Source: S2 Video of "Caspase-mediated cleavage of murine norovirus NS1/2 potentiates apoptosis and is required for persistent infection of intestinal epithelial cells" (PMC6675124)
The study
The authors work with murine norovirus (MNV) and ask what happens when host caspases cut the viral protein NS1/2. They compare a persistent strain (CR6), a non-persistent strain (CW3) and a CR6 mutant lacking the caspase sites, in cultured cells and in mice.

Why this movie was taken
It is one of a set of five live-imaging movies (CW3, CR6, CR6 mutant, mock-infected, staurosporine-treated). This one is labelled as strain CR6 at MOI 1 (the methods say 0.5). The cells are M2C-CD300lf, a mouse colonic epithelial line carrying the MNV receptor, infected as a confluent monolayer in a 96-well plate. Single panel: IncuCyte phase contrast (grey), 10x objective, with Annexin V Green (phosphatidylserine exposed on the cell surface, a marker of apoptosis) and Cytotox Red (dye entering cells whose membrane is permeable). Overlap looks yellow to orange. Images every 30 min; the printed clock runs from day 0, 0:00 to day 2, 16:00. Whether clock zero is exactly the time of infection is not stated. Scale bar 300 µm; field 1.70 x 1.27 mm.

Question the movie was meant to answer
Do cell coverage, Annexin V staining and Cytotox staining change over time in this culture, and if so when and where?

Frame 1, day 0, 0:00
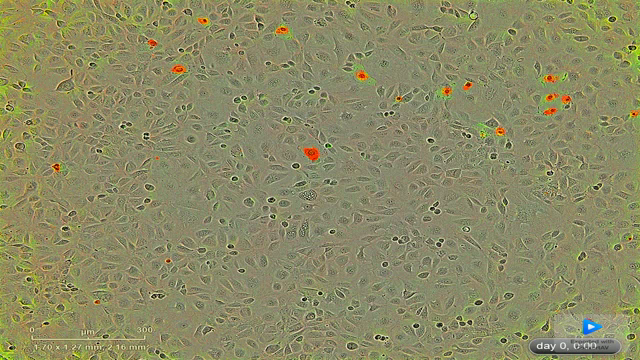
These M2C-CD300lf cells form an epithelial sheet that renews itself by division, and they carry CD300lf, the receptor MNV needs for entry. From other work, the virus replicates its RNA on remodelled membranes in the cytoplasm within hours, and infected cells can activate caspases, which then cut NS1/2. Caspases also let phosphatidylserine flip to the outer membrane leaflet, where Annexin V binds it. With few phagocytes to clear them in culture, dying cells later lose membrane integrity and admit Cytotox. The movie asks whether, when and where CR6-exposed cells take this path.

For now the sheet is largely alive and attached: spread, polygonal to spindle-shaped cells cover nearly the whole field, with visible nuclei and unlabelled interiors. Scattered rounded, refractile cells, several in tight pairs, are probably dividing, though some could be loosely attached or dying. Only some fifteen to twenty cells or fragments hold Cytotox, a few with Annexin V at their margins. These already have leaky membranes, so they more likely reflect culture turnover or handling than viral killing, unless infection began well before clock zero. The diffuse Annexin-channel haze along the field edges outlines no particular cells and is probably background, so I would not count it as apoptosis.

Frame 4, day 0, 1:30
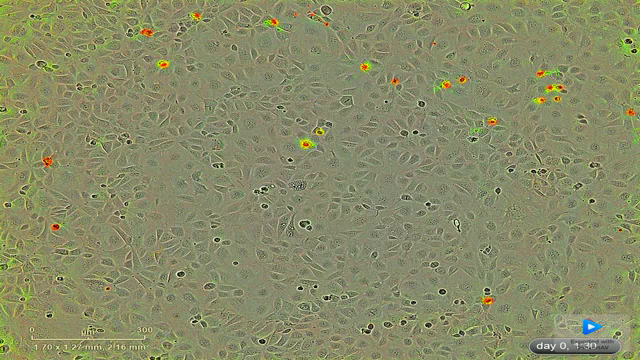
The sheet stays alive and almost fully attached, while cells that were already leaky go on to label more strongly with Annexin V. The clearest case is the large central cell: at clock zero Cytotox filled its broad body, and within 30 min it has condensed to a compact core ringed by Annexin V. The small rounded cell beside it also becomes Annexin-positive, and the cluster of dead cells near the upper right gains signal. Most of this gain comes in the first 30 min, then levels off. Annexin V can reach inner-leaflet phosphatidylserine through a torn membrane, so these double-positive cells need not be apoptotic, and part of the rise may be the probe still equilibrating.

Only a few new Cytotox-positive cells appear, widely scattered, so I see no spreading death. Unlabelled rounded cells and pairs change from frame to frame, which fits ongoing division. Any viral replication is probably still too early to kill cells, if infection began near clock zero.

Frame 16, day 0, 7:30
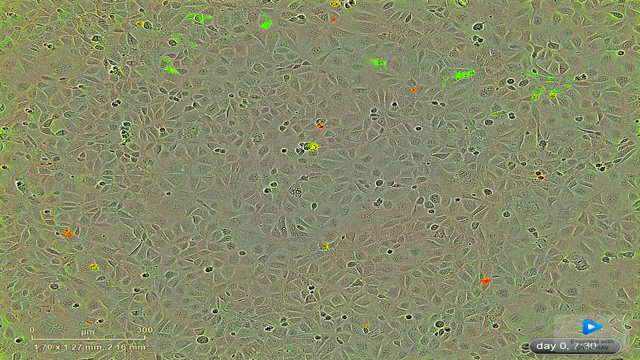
The cells that died early are now breaking down while the sheet around them stays alive and nearly gap-free. From about 4:30, many lose Cytotox but keep Annexin V: the upper-right cluster and several corpses near the top go from double-positive to ragged, partly stretched Annexin patches. Cytotox binds nucleic acid, so their DNA is probably being degraded or shed, leaving phosphatidylserine-rich membrane stuck to the sheet, where moving neighbours may smear or engulf it. The loss is staggered: one cell beside the cluster stays strongly labelled until 5:30, then fades by 7:30, while a lower-right corpse keeps its Cytotox. That argues against bleaching alone. These Annexin-only patches are therefore late remnants, not early apoptotic cells.

New deaths are few and scattered, including one below the centre and another in a rounded cluster at the right. Unlabelled rounded pairs keep appearing, probably dividing cells. I see no wave of killing; CR6 could be replicating silently, but these markers cannot show it.

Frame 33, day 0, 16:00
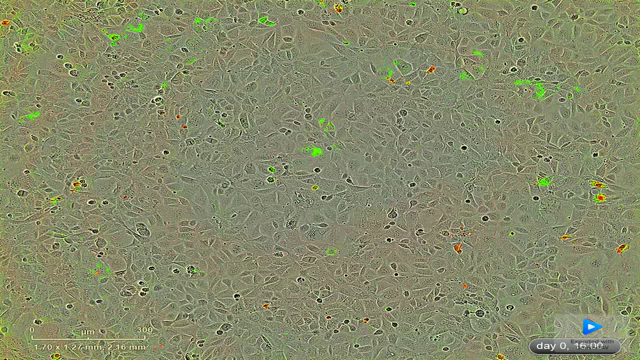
Cell death picks up modestly from about 10:30 but stays scattered, and the sheet keeps its cover. Near the right edge, a cell that is already compact and refractile at 10:00, with only a trace of Annexin V, holds Cytotox by 10:30, beside a smooth swelling that also fills with the dye. By 12:00 the swelling has faded and Annexin V rings the core, so this cell shrank first, then leaked, and bound most of its Annexin V afterwards. A spread cell just above it leaks at 13:00-13:30 and gains Annexin V at its margins by 14:30, and others die lower in the right half. Membrane leakage therefore comes before or close to strong phosphatidylserine labelling. That could be lytic death, or apoptosis too fast for this sampling. Further down, a granular, bubbly patch of cells at 13:00 carries Cytotox specks by 16:00, which better suits fragmentation before leakage.

Older corpses, including the central one, lose Cytotox, and their Annexin-positive remnants stretch with the moving sheet, some now tracing the outlines of intact-looking neighbours, probably as adhering debris. Cytotox-labelled area grows by about 60% from 10:30 to 16:00, while in the mock-infected culture it stays flat. Early CR6 killing is therefore more likely than ordinary turnover, although this compares one field with one field.

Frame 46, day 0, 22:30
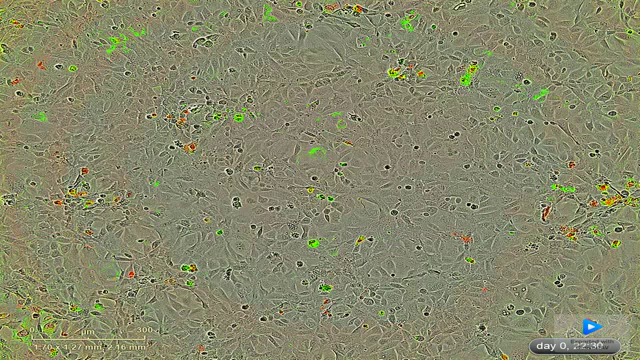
Cell death is now speeding up and gathering into foci, although the sheet still covers most of the field. Little is added until about 18:00. From 19:00 to 20:30 onward, new deaths build up beside the older corpses at the right edge, and at the left edge, upper left and upper right. At the right-edge focus, surviving cells are drawn into thin strands as dying neighbours shrink.

Cells die along different routes. One granular, spread cell near that focus takes up weak, diffuse Cytotox by 19:00 and collapses into a narrow remnant by 21:30 with little Annexin V, suggesting early membrane rupture. Below the centre, a newly labelled cell is Annexin-positive by 20:30 and still lacks obvious Cytotox at 22:30, as expected for apoptosis. So not all new death is leakage-first, and Annexin-only signal no longer always means an old remnant.

The timing would suit CR6-triggered caspase activity. Clustering could reflect local viral spread, signals from dying cells or shared stress; these markers cannot distinguish them.

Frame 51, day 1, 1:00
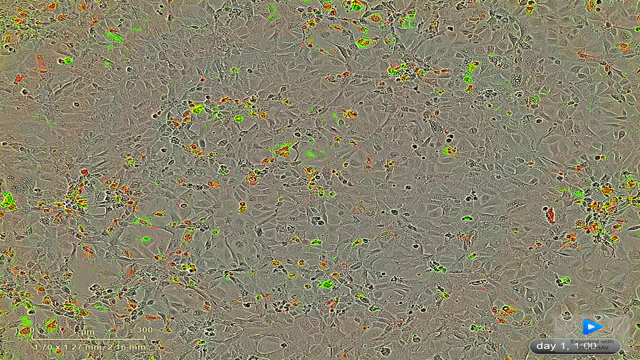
Cell death now takes off: the culture has gone from a few foci to dozens of newly labelled cells, mostly from 23:30 onward. The left and lower-left foci enlarge into crowded bands, but single cells also die through the centre and along the top, so this is not just one advancing front. At MOI 0.5-1, roughly 40-60% of cells should receive virus initially, so staggered death of first-round cells, with or without secondary spread, could give this pattern. The right-centre sheet remains largely spared.

At the left edge, a granular, rounded cluster is unlabelled until 23:00, then strongly Annexin-positive by 23:30, which suits apoptosis. Elsewhere, still-spread cells show Cytotox inside and Annexin V at their margins, so leakage comes close to, or before, phosphatidylserine detection. Caspase-driven death moving quickly to secondary lysis is plausible, but unproven here.

Cover is still high, but around the left foci cells shrink and neighbours stretch into strands, leaving clear spaces that are probably the first small gaps.

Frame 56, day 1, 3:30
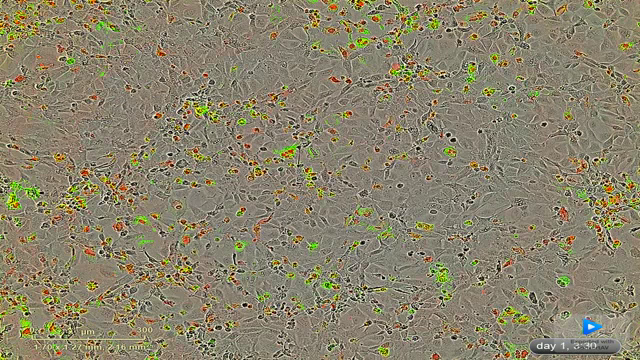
Death is now spreading through much of the sheet: new labelled cells appear at every time point, and the foci at the left, top and upper centre begin to merge, while parts of the right-centre stay comparatively spared.

Apoptosis is clearest at the left edge. A flat, granular patch contracts into a bubbly cluster by 1:30-2:00, gains Annexin V from 2:30 and is strongly positive by 3:30 with little Cytotox. Contraction and blebbing before phosphatidylserine exposure, with membranes still closed, fit caspase-driven death. A granular cluster in the lower right-centre does much the same. Elsewhere leakage comes early: a spread cell near the centre takes up Cytotox by 1:30-2:00, before strong Annexin V.

Survivors are drawn into strands as neighbours shrink, so cover is thinning. Some clear spaces I called gaps hold faint cell outlines and may be spanned by very flat cells. The mock-infected culture has only about a dozen Cytotox-positive bodies around this time, against more than 300 here, so CR6 infection rather than culture conditions most likely drives this killing.

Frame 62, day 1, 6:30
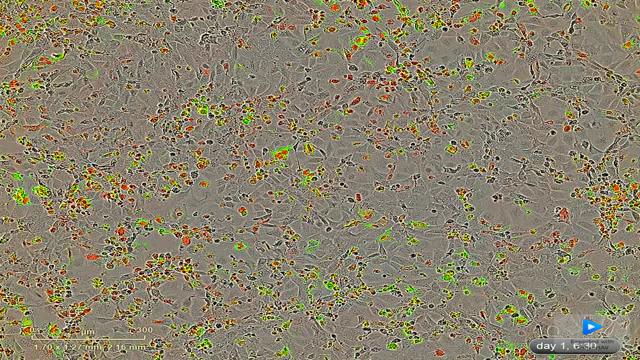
Death keeps spreading, but its growth is slowing: Cytotox-labelled area now rises about half as fast as in the previous interval, although crowding may hide some new deaths. The apoptotic cells of the last interval are now losing their membranes. The left-edge cluster, strongly Annexin-positive with little Cytotox at 3:30, gains Cytotox from about 4:00-5:00 and is largely double-positive by 6:30. This blebbing, Annexin, then Cytotox order fits apoptosis followed by secondary lysis within a couple of hours, so many double-positive cells elsewhere could have passed through a short Annexin-only stage. Not all do: just above this cluster, granular, elongated cells take up weak Cytotox from about 4:30 with little Annexin V.

Foci along the lower half now join into an almost continuous band, and labelled cells also increase in the right-centre, though parts there remain spared. Dead and shrunken cells line up along strands around clearer areas. Beside the left focus, one such area holds a very flat cell with a visible nucleus throughout, so survivors probably spread into vacated space, and clear does not always mean bare. The slowing would fit most first-round cells having died, with later infection rounds sustaining the rest, but the markers cannot show virus.

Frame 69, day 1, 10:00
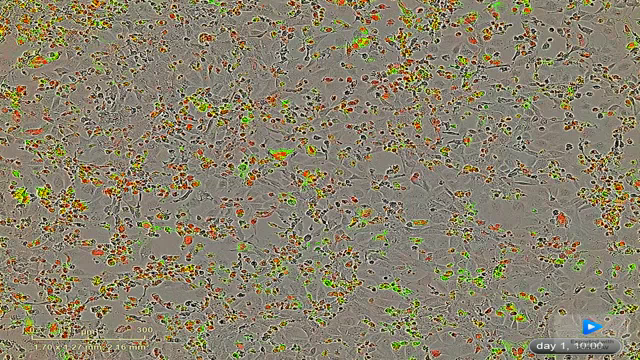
Death continues to build, though more slowly, and the sheet is reorganizing into cords of corpses separated by clear spaces. Cytotox-labelled area still grows by roughly a tenth while Annexin-labelled area is level, as expected if membrane failure in cells already dying now outweighs new phosphatidylserine exposure. The left and lower-left bands thicken, and shrunken, refractile cells, many with Cytotox, become more numerous across the centre and right-centre, so the spared areas are filling in. The left-edge apoptotic clusters stay in place with both labels, consistent with secondary lysis while corpses remain stuck together.

New apoptosis has not stopped. Near the centre, a patch of cells turns bubbly by 7:30, shows faint Annexin V by 8:30 and clear Annexin V by 9:30, with little Cytotox. Above the left focus, a patch rounds up and turns granular around 9:00-9:30 with little label, probably an early blebbing stage. In the lower right-centre, Annexin-rich cells with little Cytotox persist.

Beside the left focus, the flat, nucleated cell spreads wider by 9:00-10:00 as the corpses around it draw apart, supporting the idea that survivors cover vacated space. The smoothest lower-left clearings are probably truly bare. Staggered timing would fit successive infection rounds, but stress from dying neighbours could contribute.

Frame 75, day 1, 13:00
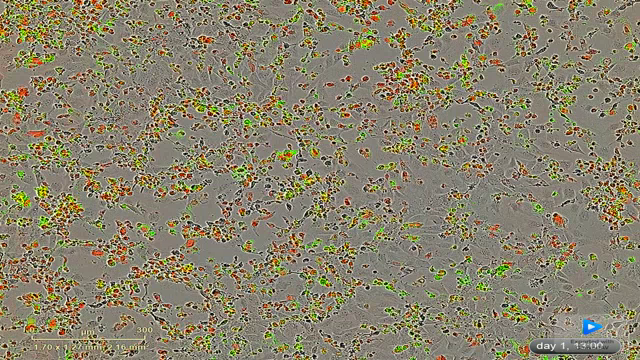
The sheet is now losing cover as well as viability: between the cords of corpses left of centre, the flat cells that had bridged the spaces thin out, and smooth clearings widen and join. The change is quickest around 11:00-12:00, when a patch in the upper part of this region pulls into long thin strands and opens, while its cells round up and pack into the flanking cords. Dying cells probably lose focal adhesions and contract while still tethered to neighbours, so the sheet tears into cords. Spreading by survivors, which I stressed earlier, no longer keeps pace here.

A bubbly cluster near the centre grows more strongly Annexin-positive by 11:30 and still shows little Cytotox at 13:00, so closed-membrane apoptosis can outlast the couple of hours seen at the left edge. Annexin-rich cells also persist in the lower right-centre, where flat, nucleated cells still cover much of the surface. Death there lags, perhaps through later infection, though the markers cannot show virus.

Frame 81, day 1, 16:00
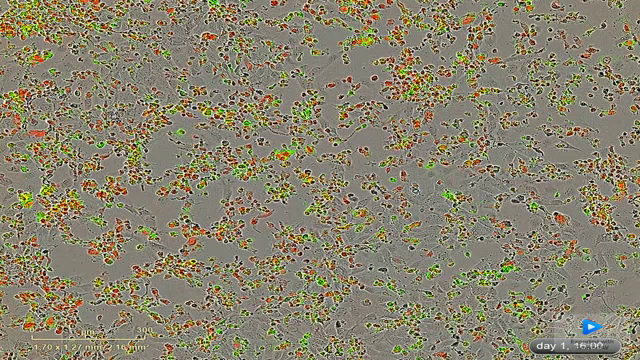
Death and retraction now reach further into the right half, so the sheet is opening there as it did earlier on the left. Flat cells between the upper-right cords thin out, and their corpses gather around smoother clearings. In the lower right-centre, rounded cells multiply while some flat, nucleated cells remain attached, so this region still lags. A compact group in the right-centre rounds up and blebs by 13:30 with little label, gains Annexin V from 14:30 and brightens to 16:00 with little Cytotox. Cells there are therefore still entering apoptosis, blebbing before phosphatidylserine exposure and with largely closed membranes.

On the left, where most cells are already dead, change is slower. The cord beside the large clearing draws together and gains Annexin V by about 14:30-15:00, and the clearing's edge smooths and recedes. Most corpses stay tethered rather than floating away, and a few elongated survivors still cross the spaces. Late apoptosis in remaining cells would fit later CR6 infection, but lost contacts and failing attachment could also kill them.

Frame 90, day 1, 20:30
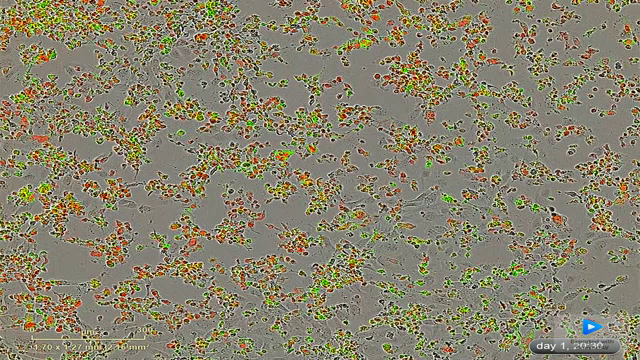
The sheet's last bridges are now failing, so the remaining loss is more of attachment and cover than of newly labelled cells. In the left half, loosely scattered corpses and survivors draw into tighter cords by about 18:00-19:00, and the spaces beside them widen and join. A new clearing also opens at lower left of centre from about 17:30. Beside the left focus, elongated cells still span a clearing at 18:00. By 19:00 their long processes have withdrawn, leaving short, flat bodies with little label. Just below, a partly Annexin-positive cell loses its long process over the same hour and is a small Annexin-positive remnant by 20:30. Losing anchorage or tethered neighbours probably makes such survivors retract, whether or not they are infected.

The lower right-centre still lags: flat, nucleated cells remain between Annexin-rich clusters. Most labelled corpses stay stuck in place, so label now tracks accumulated death better than its current rate.

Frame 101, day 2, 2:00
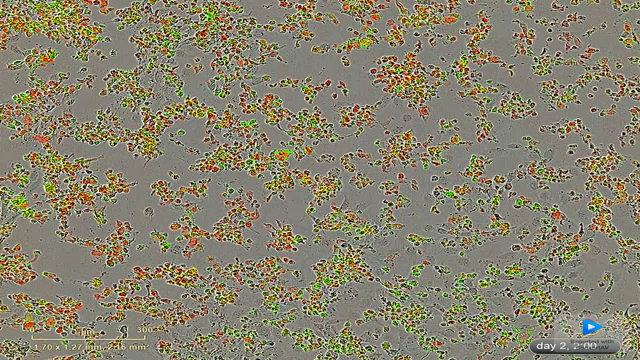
The remaining sheet is breaking up into separate islands, mostly because tethers snap and clusters contract rather than because many more cells label. Below the left focus, the chain of dead cells along the large clearing parts between 21:30 and 22:30, and its pieces stay stuck in place. Over about the same time, two neighbouring clusters just above draw together and join. Corpses cannot pull, so the force probably comes from the last contractile survivors or from tension stored in the cords.

Survivors are fewer. Beside these clusters, a small, granular, barely labelled cell still has a thin process at 1:00; by 2:00 the process is gone and the cell is compact and round, so it loses its spread shape before either marker shows. Spindle cells that bridged the right-centre at 20:30 have also gone, and a clearing has opened there.

The lower right-centre still holds some flat cells among Annexin-rich clusters, but its spaces are widening, so its lag is closing. The same retraction could follow infection or lost neighbours.

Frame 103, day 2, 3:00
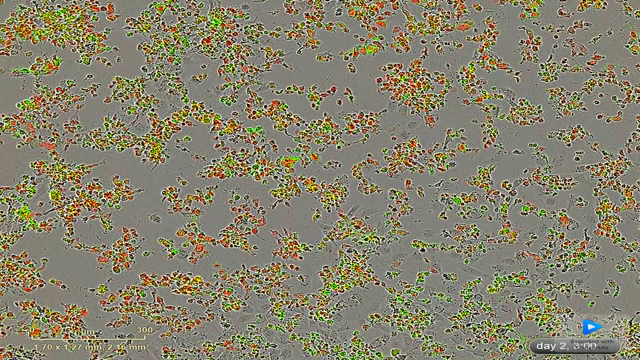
The culture is close to a standstill: the islands of dead cells hold their shapes and the clearings barely widen over this hour. The chain running from the left focus toward its lower neighbour stays connected, and the whole field shifts together, so that displacement is not migration. Most corpses keep both labels and stay attached. This suggests that little contractile force is left in these cords, and that stored tension has mostly been spent.

A few cells are still changing. The granular, barely labelled cell that rounded up by 2:00 stays round at 2:30, then becomes irregular and slightly drawn out by 3:00, still without clear label. It could be re-spreading or blebbing, so its rounding should not yet be read as committed death. Beside the left focus, a thin, dark process is more evident between two clusters by 3:00, probably a surviving cell being stretched or extending.

The lower right-centre keeps its flat cells among Annexin-rich clusters, so a small pool remains that could still die.

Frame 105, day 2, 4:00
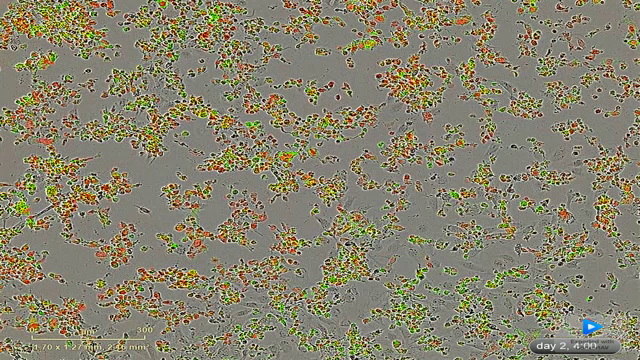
The few survivors are still actively reshaping on an otherwise static field of corpses. The granular cell that had rounded by 2:00 and looked irregular at 3:00 has drawn out with short pointed processes by 3:30 and is a slim spindle by 4:00, still without clear Annexin V or Cytotox. That favours re-spreading over blebbing, so my earlier reading of its rounding as a possible step toward death now looks wrong. It probably lost and then regained adhesion, although a stressed or infected cell could do the same.

Beside the left focus, the dark process between two clusters becomes longer and thicker through 3:30 and 4:00. The clusters do not clearly move apart, so a living cell is more likely extending along or between them than being passively stretched.

The double-positive islands keep their shapes and the clearings barely change, so little new death or detachment is evident. Flat, nucleated cells persist in the lower right-centre. Whether these survivors are uninfected, infected late or resistant cannot be told from these markers.

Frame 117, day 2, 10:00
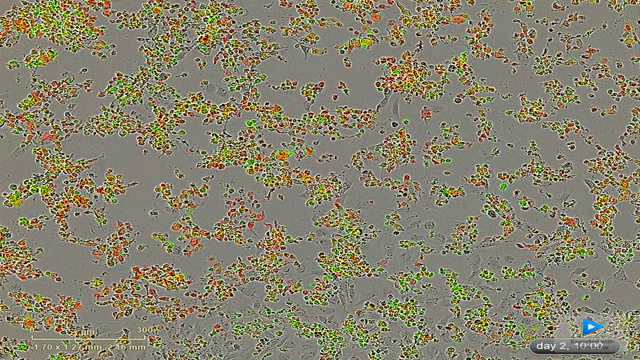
The survivors keep cycling between spreading and retracting while the islands of dead cells around them stay in place. The granular cell that re-spread by 4:00 lengthens into a spindle with its finest, longest processes at about 7:00, then has pulled them in by 8:00 and remains compact, without clear Annexin V or Cytotox, to 10:00. This second rounding shows that its recovered adhesion did not last. It could be mitotic rounding, motility or failing adhesion, but two unlabelled hours without division or blebbing leave its fate open.

Beside the left focus, the dark process bridges the gap between its two clusters at 4:30, thins to a thread by 5:00 and is gone by 6:00; an Annexin-rich cluster there then moves against the neighbouring cord by 8:00. The bridge probably retracted or snapped, and lost tension could have let the cluster move. Meanwhile, a spindle-shaped cell below the upper-centre island becomes more conspicuous, so some living cells are still extending.

A cell in the right-centre rounds up and blebs at 6:00, gains faint Annexin V by 6:30-7:00 and is strongly positive by 7:30, with little Cytotox to 10:00, so occasional closed-membrane apoptosis continues. Flat, nucleated cells persist in the lower right-centre, so killing is incomplete, whether because they are uninfected, late-infected or resistant.

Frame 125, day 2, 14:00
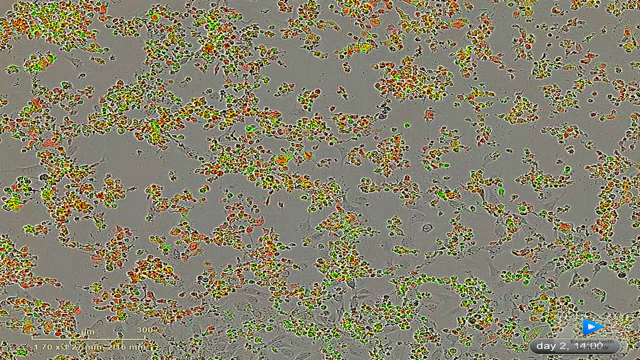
Most of the field is now stuck-down corpses, and the few living cells diverge: some respread while others die. The granular cell that had rounded for a second time by 8:00 gains Annexin V from about 11:00 and is clearly positive, probably with some Cytotox, by 12:00. Its failing adhesion therefore ended in death, not division. From 12:30 a pale, granular, unlabelled cell extends from the neighbouring island and touches it.

Below the upper-centre island, the spindle cell stays stretched between two clusters through 13:00, then gives way in its middle by 13:30, leaving dark, lobed remnants at its two ends. A flat, nucleated cell beside it has spread broadly from 11:30 and is still spread at 13:30, but by 14:00 it is no longer visible and a dark, lobed group fills the gap. The flat cell has probably rounded up against what is left of the spindle. The group lacks clear label, so blebbing, detachment and temporary rounding all remain possible.

Beside the left focus, an Annexin-rich cluster parts from its neighbouring cord, and an unlabelled cell at the junction is round by about 11:30-12:00 and stays so. Just above, a flat cell extends a broad, thin margin into the clearing by about 12:00. Flat cells in the lower right-centre remain attached; persistence alone does not show regrowth.

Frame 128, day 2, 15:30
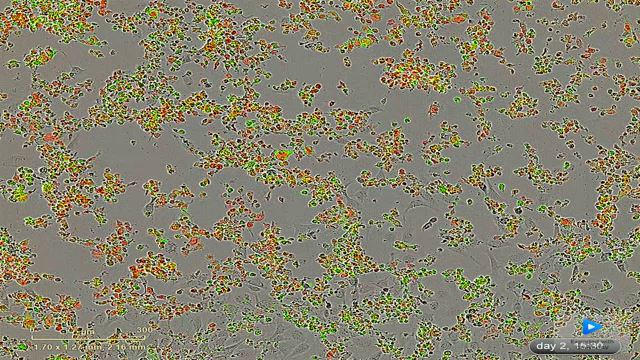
Some survivors are recovering their spread shape, and one is probably dividing, while the islands of corpses around them barely change. Below the upper-centre island, the main part of the dark, lobed group moves against the neighbouring cluster by 14:30, stretches along its edge by 15:00 and ends as a thin, flat cell by 15:30, without clear Annexin V or Cytotox. It is probably the flat cell that had rounded up by 14:00, so its rounding was temporary. A small teardrop-shaped body stays tethered to the island and gains faint label by 15:30. It is probably what remains of the broken spindle cell, now dying, so the two neighbours seem to have met opposite fates.

In the right-centre clearing, an unlabelled cell is round from 14:00 to 15:00, then becomes an elongated, two-lobed body by 15:30. Rounding for about an hour followed by this shape suggests mitosis and cytokinesis, although simple re-elongation is possible until two daughters separate.

Flat cells nearby remain spread. Killing is therefore incomplete and some cells may still proliferate, but one probable division does not show the sheet regrowing, or that these cells are uninfected.

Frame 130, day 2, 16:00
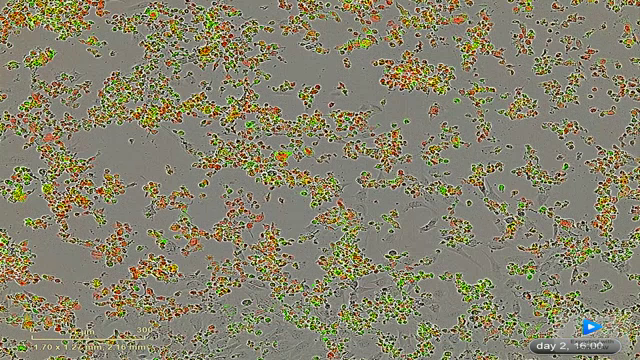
Survivors are still changing shape at the end of the movie. The two-lobed cell in the right-centre clearing flattens and loses its rounded, refractile look, becoming a longer, granular body without clear Annexin V or Cytotox. This re-adhesion fits daughters spreading after mitosis, but no separate pair is resolved, so division remains probable rather than shown.

Below it, a large round cell without clear label appears beside a small Annexin-rich cluster, which shifts and bends at the same time. A flat cell beneath the cluster probably rounded up and dragged the corpses with it; mitosis, detachment or early death are all possible. The islands and clearings otherwise hold.

Over the whole movie, both markers rose modestly from day 0, 10:30 and steeply from about 23:30, most on the left, then more slowly from about day 1, 5:00. Clearings opened mainly from day 1, about 11:00, to day 2, 4:00. The mock-infected sheet stays closed and nearly free of Cytotox, so CR6 infection most likely caused this killing. The mutant without caspase sites also kills, but later and less, so those sites probably hasten or amplify death rather than being needed for it; single fields cannot settle this.

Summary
M2C-CD300lf cells form a renewing epithelial sheet held by contacts and adhesion. In other work, MNV-infected macrophages activate caspase-3 from about 15 h (PMC11398682), and caspases expose phosphatidylserine before membranes fail. At day 0, 0:00 the sheet was nearly complete, with a few already leaky cells. Deaths stayed scattered through 16:00, gathered into foci from about 19:00-20:30, rose steeply from about 23:30 and slowed from about day 1, 5:00. Some cells blebbed, bound Annexin V, then admitted Cytotox, as at the left edge between day 1, 1:30 and 6:30; this fits apoptosis followed by secondary lysis. Others leaked early with little Annexin V. As cells shrank while still tethered, the sheet tore into cords, especially from day 1, 11:00, and into islands by day 2, 2:00. Corpses mostly stayed attached, while a few unlabelled cells kept spreading and retracting, some dying late. The mock culture stayed closed, so CR6 infection very probably caused the death, but the markers report dying cells, not virus or caspases.

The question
Yes, all three change. Cytotox-positive bodies number about 23 at day 0, 10:30, 90 at 23:30, 185 at day 1, 1:00 and 430 at 6:30, then level off near 400-500 as corpses merge; Annexin V rises nearly in step. The first foci lie at the left, upper left, upper right and right edge, the steepest rise is on the left, and the lower right-centre lags. Clearings open left of centre from about day 1, 11:00 and widen until about day 2, 4:00; 16:00 differs little. Attached corpses make remaining coverage overstate living cells. In the mock movie, which ends at day 2, 12:30, only about 11-17 bodies hold Cytotox from day 0, 7:30 onward, Annexin V rises slowly and the sheet closes, so the killing follows infection. The mutant without caspase sites also dies, but reaches half of its final Cytotox area about 6 h later, ends with little over half of the CR6 area and keeps most of its sheet. CW3 kills less still. NS1/2 cleavage therefore probably speeds or increases killing without being required, but each condition is one field and starting density differs.

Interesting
First, the order of the markers differs from a plain apoptosis control. With staurosporine, Annexin V area peaks at about 12 h and Cytotox much later, at about 28 h, whereas with CR6 the two rise together and some cells leak first. MNV-infected macrophages given caspase inhibitors swell and leak instead of fragmenting (PMC2753316), so two death routes may coexist here. The order is clear, its mechanism open. Staining for cleaved caspase-3 and adding a caspase inhibitor, with imaging every few minutes, would test it.

Second, deaths clustered before becoming widespread, and the lower right-centre lagged. This could mean local viral spread, death signals or uneven cell state. The pattern is clear; its cause is open. A viral RNA or protein readout, spatial statistics and neutralizing antibody added after entry could separate these.

Third, late survivors had different fates. One re-spread between day 2, 3:00 and 4:00, rounded again by 8:00 and bound Annexin V from about 11:00; another probably divided around 15:30; flat cells persisted to the end. Survival to 16:00 is certain for some, division only probable. They may be uninfected, late-infected or resistant. Staining survivors for virus and CD300lf, and tracking nuclei, would distinguish these.

